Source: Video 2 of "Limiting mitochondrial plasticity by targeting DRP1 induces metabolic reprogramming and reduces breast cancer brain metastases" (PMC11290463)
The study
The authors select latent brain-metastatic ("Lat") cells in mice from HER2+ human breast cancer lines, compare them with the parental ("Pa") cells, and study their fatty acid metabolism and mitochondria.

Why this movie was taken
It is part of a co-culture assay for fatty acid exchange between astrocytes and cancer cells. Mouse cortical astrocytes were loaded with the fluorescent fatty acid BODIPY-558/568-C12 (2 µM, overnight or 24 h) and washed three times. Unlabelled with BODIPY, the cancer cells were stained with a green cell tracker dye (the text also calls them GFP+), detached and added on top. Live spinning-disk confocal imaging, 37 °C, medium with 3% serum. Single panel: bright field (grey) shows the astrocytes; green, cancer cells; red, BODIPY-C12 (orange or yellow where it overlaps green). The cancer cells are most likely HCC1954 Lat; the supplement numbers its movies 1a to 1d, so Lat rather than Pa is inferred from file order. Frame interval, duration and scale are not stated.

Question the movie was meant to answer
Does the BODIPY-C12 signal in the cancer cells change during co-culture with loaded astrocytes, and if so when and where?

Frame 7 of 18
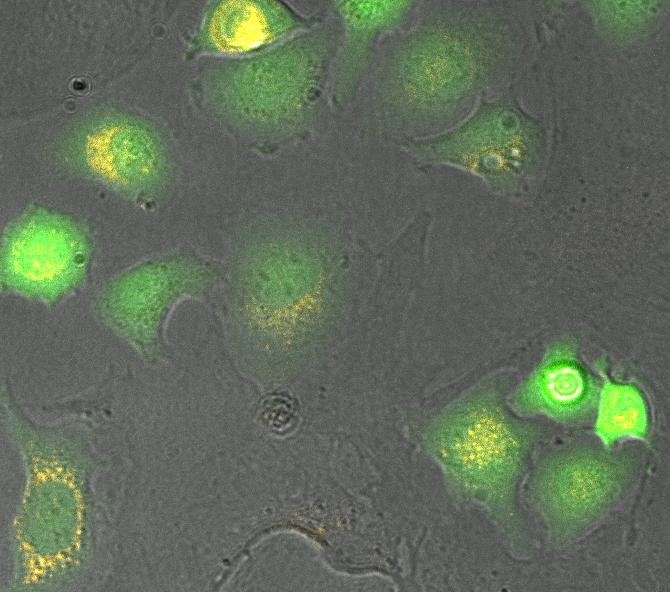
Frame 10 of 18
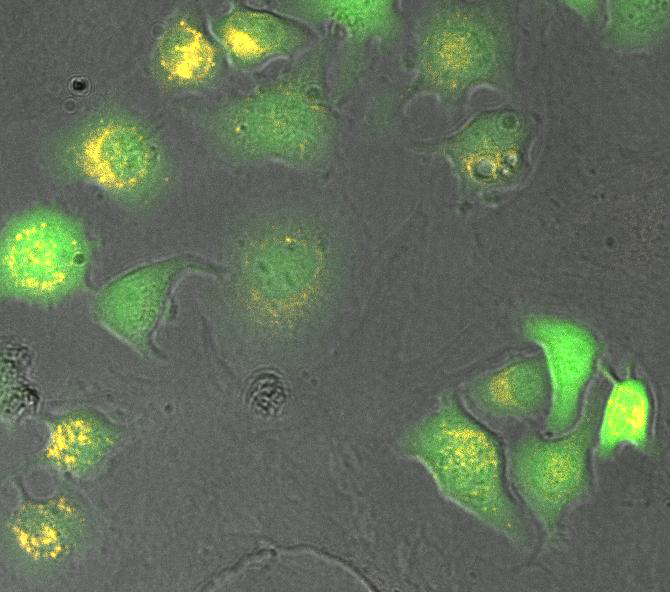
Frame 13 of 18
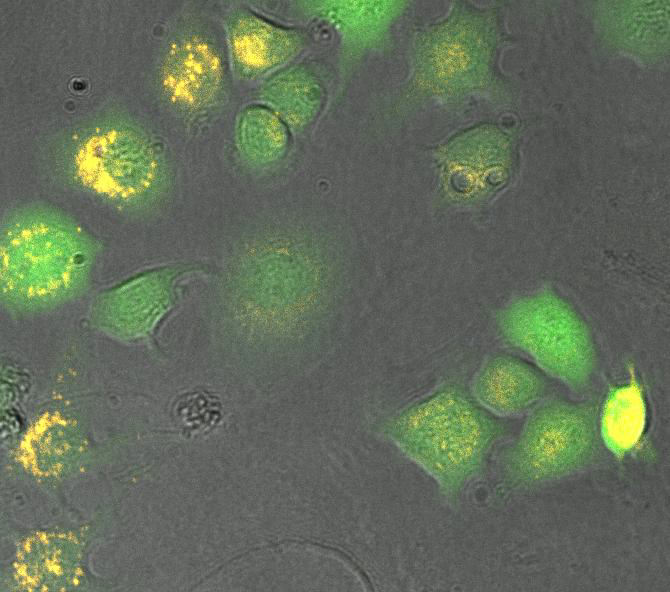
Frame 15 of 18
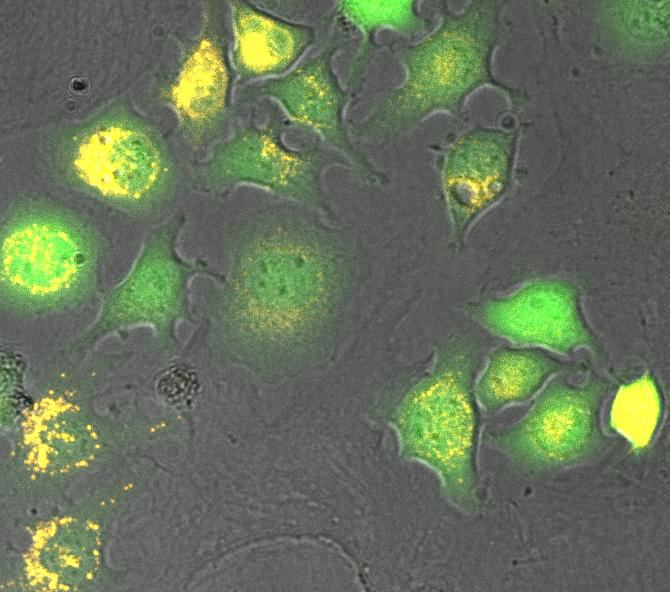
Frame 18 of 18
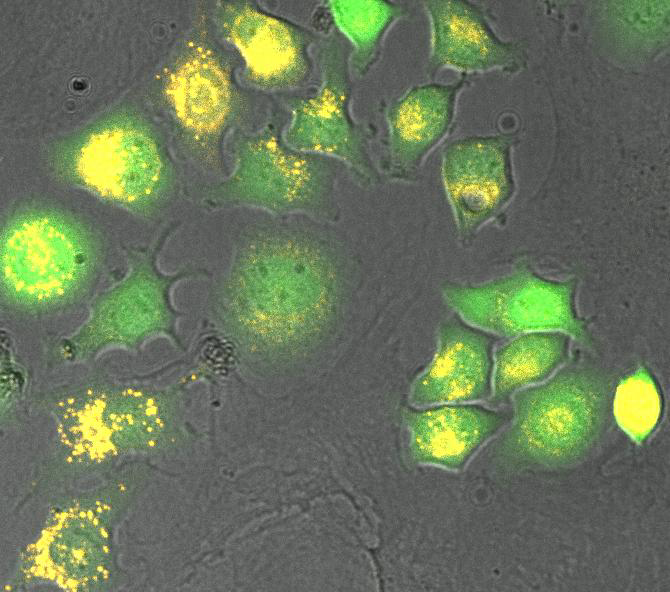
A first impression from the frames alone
BODIPY-C12 seems to step up around mitotic exit instead of only being split between daughters. Frames show: in all four divisions the daughters show more BODIPY than the mother did, often within one or two frames of separating. The cluster's left cell is modestly beaded at frame 15 and a dim sphere at frame 16. At frame 17 its two daughters, still rounded, already have bright central stores. The pair below the upper cells goes from weak speckle at frame 13 to clear puncta at frame 14. Known: lipid demand and membrane remodelling change through mitosis and early G1. Inference: lipid import or droplet packing may rise at cytokinesis or early G1, which would make division a loading window as well as an inheritance event. Rounding thickness, droplet regrouping and the softer focus at frame 13 could produce some or all of the step.

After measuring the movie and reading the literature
Fatty-acid brightening at division is probably mostly optical
Four dividing cancer cells gave daughters that look richer in a fluorescent fatty acid, but brightness changes across the whole picture and cell rounding could produce most of this, so the movie does not show that division is a special time for taking up fat, although two cells did outpace their neighbours.

HCC1954 Lat cells on astrocytes loaded with a red fatty acid steadily gain it. The first reader saw four cells brighten around division and proposed a loading window. Four of four do look brighter. Whether lipid was added needs red summed through the depth of each cell until its daughters have flattened again. This single-plane movie cannot give that, so the cause stays inferred.

Part of the step belongs to the whole picture. Non-dividing cells brighten together from frame 9 to 10 (green x1.42, red x2.23) and 13 to 14 (x1.36, x1.86). The tracker dye is given once, so these look like focus or display changes. Two of the visible steps fall on them. In total red, the lower-left cell stays inside the control range (x1.78, 0.58-1.84), as does the cell below the upper pair at exit (x1.35, 1.14-1.58), although their red/green ratios are just above it and the second gains more later (x1.56, controls up to 1.28).

Two of four go against an artefact. The cluster cell and the upper cell divide while the field is steady and exceed all six controls: x1.22 against at most 1.00, and by frame 18 x1.55 against at most 1.29. They are followed for one or two frames only, while the daughters are compact. The rounded cluster mother had lost green and red alike, as a changed optical section would give.

The Pa movie shows later frames. One mother's red/green ratio doubles on rounding, before division (0.105 to 0.224), while all controls fall; it reaches 0.303 in the daughters and returns to 0.122 as they flatten. Total red goes 32, 113, 35. A second cell reverses only partly, and its rise coincides with a field-wide jump. So full reversal is 1 of 2, in Pa rather than Lat cells.

The wide-field Lat movie gives weak support. Peak red more than doubles in a rounding cell whose fixed-background total rises x1.11. At separation neither of two cells shows a clear step, but each rises about x1.2 under one of two background choices, one cell gained x1.43 on rounding, and both mitoses were unusually long.

My reading, about 65%, is continuous uptake plus compaction, single-plane imaging and shared brightness changes. Faster early-G1 loading in some Lat daughters keeps about 15%.

The passages and figures I saw do not treat division; the supplementary figures PDF and Extended Data Fig. 2 were not opened. Droplet polarisation near metaphase is already published, as are lipid changes in dividing cells.

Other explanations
1. Higher import or esterification at mitotic exit/early G1 in some Lat cells: about 15%. For: C and D exceed 6 of 6 controls; B does so by f15-18; R/G is above the control range in all four at the middle correction, marginally in A and at f14 in B. Against: total red of A and of B at exit is inside the control range; the Pa reversal (1 full, 1 partial). The Pa cells may differ from Lat, so the reversal is not proof for Lat.
2. Existing droplets regroup with no added lipid: about 65% as a contributor, overlapping with the main explanation. For: clusters in C at f17-18, in B facing the sister, in Video 1 at f7. Cannot be separated from optical sectioning here.
3. Continuous uptake unrelated to division: present in the field (red sum 0.26 to 3.56 million, a check, partly display); enough for A, and cell-to-cell rate differences may explain B's late rise (about 55%, inference).
4. Box error or bleed from saturated neighbours: about 10%, mainly B.

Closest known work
Nearest opened: PMC6469922 (passages): in NIH 3T3 cells droplets increase and disperse in S phase and become symmetrically polarised near metaphase. Same: droplets regroup around division. Differs: no fatty-acid donor, increase placed in S phase. Left as new: only the untested possibility of faster import in early G1.
PMC3909459 (passages): 11 lipids at least 4-fold higher in dividing HeLa cells, one triacylglycerol enriched at midbodies, DGAT2 among the cytokinesis screen hits. Differs: lipidomics, not import.
PMC6258763 (passages): drug-arrested U2OS gain droplets, post-slippage cells gain fatty-acid uptake. Differs: drug, days.
PMC4849650 (opened): BODIPY-C12 in placenta; no match for division terms.
PMC10948896 (abstract only): fatty acid synthesis in G1 raises lipid mass. PMC8699393 (abstract opening only): dye transfer with mother-to-daughter accounting.

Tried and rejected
Raw red per cell: rejected, whole-field steps move red and green together. Green as sole normaliser: rejected, cytosolic dye and compact stores respond differently to section and shape; both are reported. Crosstalk varied 0-0.2. D's f18 box redrawn to exclude a neighbour. Video 1 upper rounding cell (ratio 0.134, 0.289, 0.447, f10-12) not followed on because cells meet. Video 4 is demoted from firm to weak support because totals depend on the background chosen. Literature search limited to the tool's index.

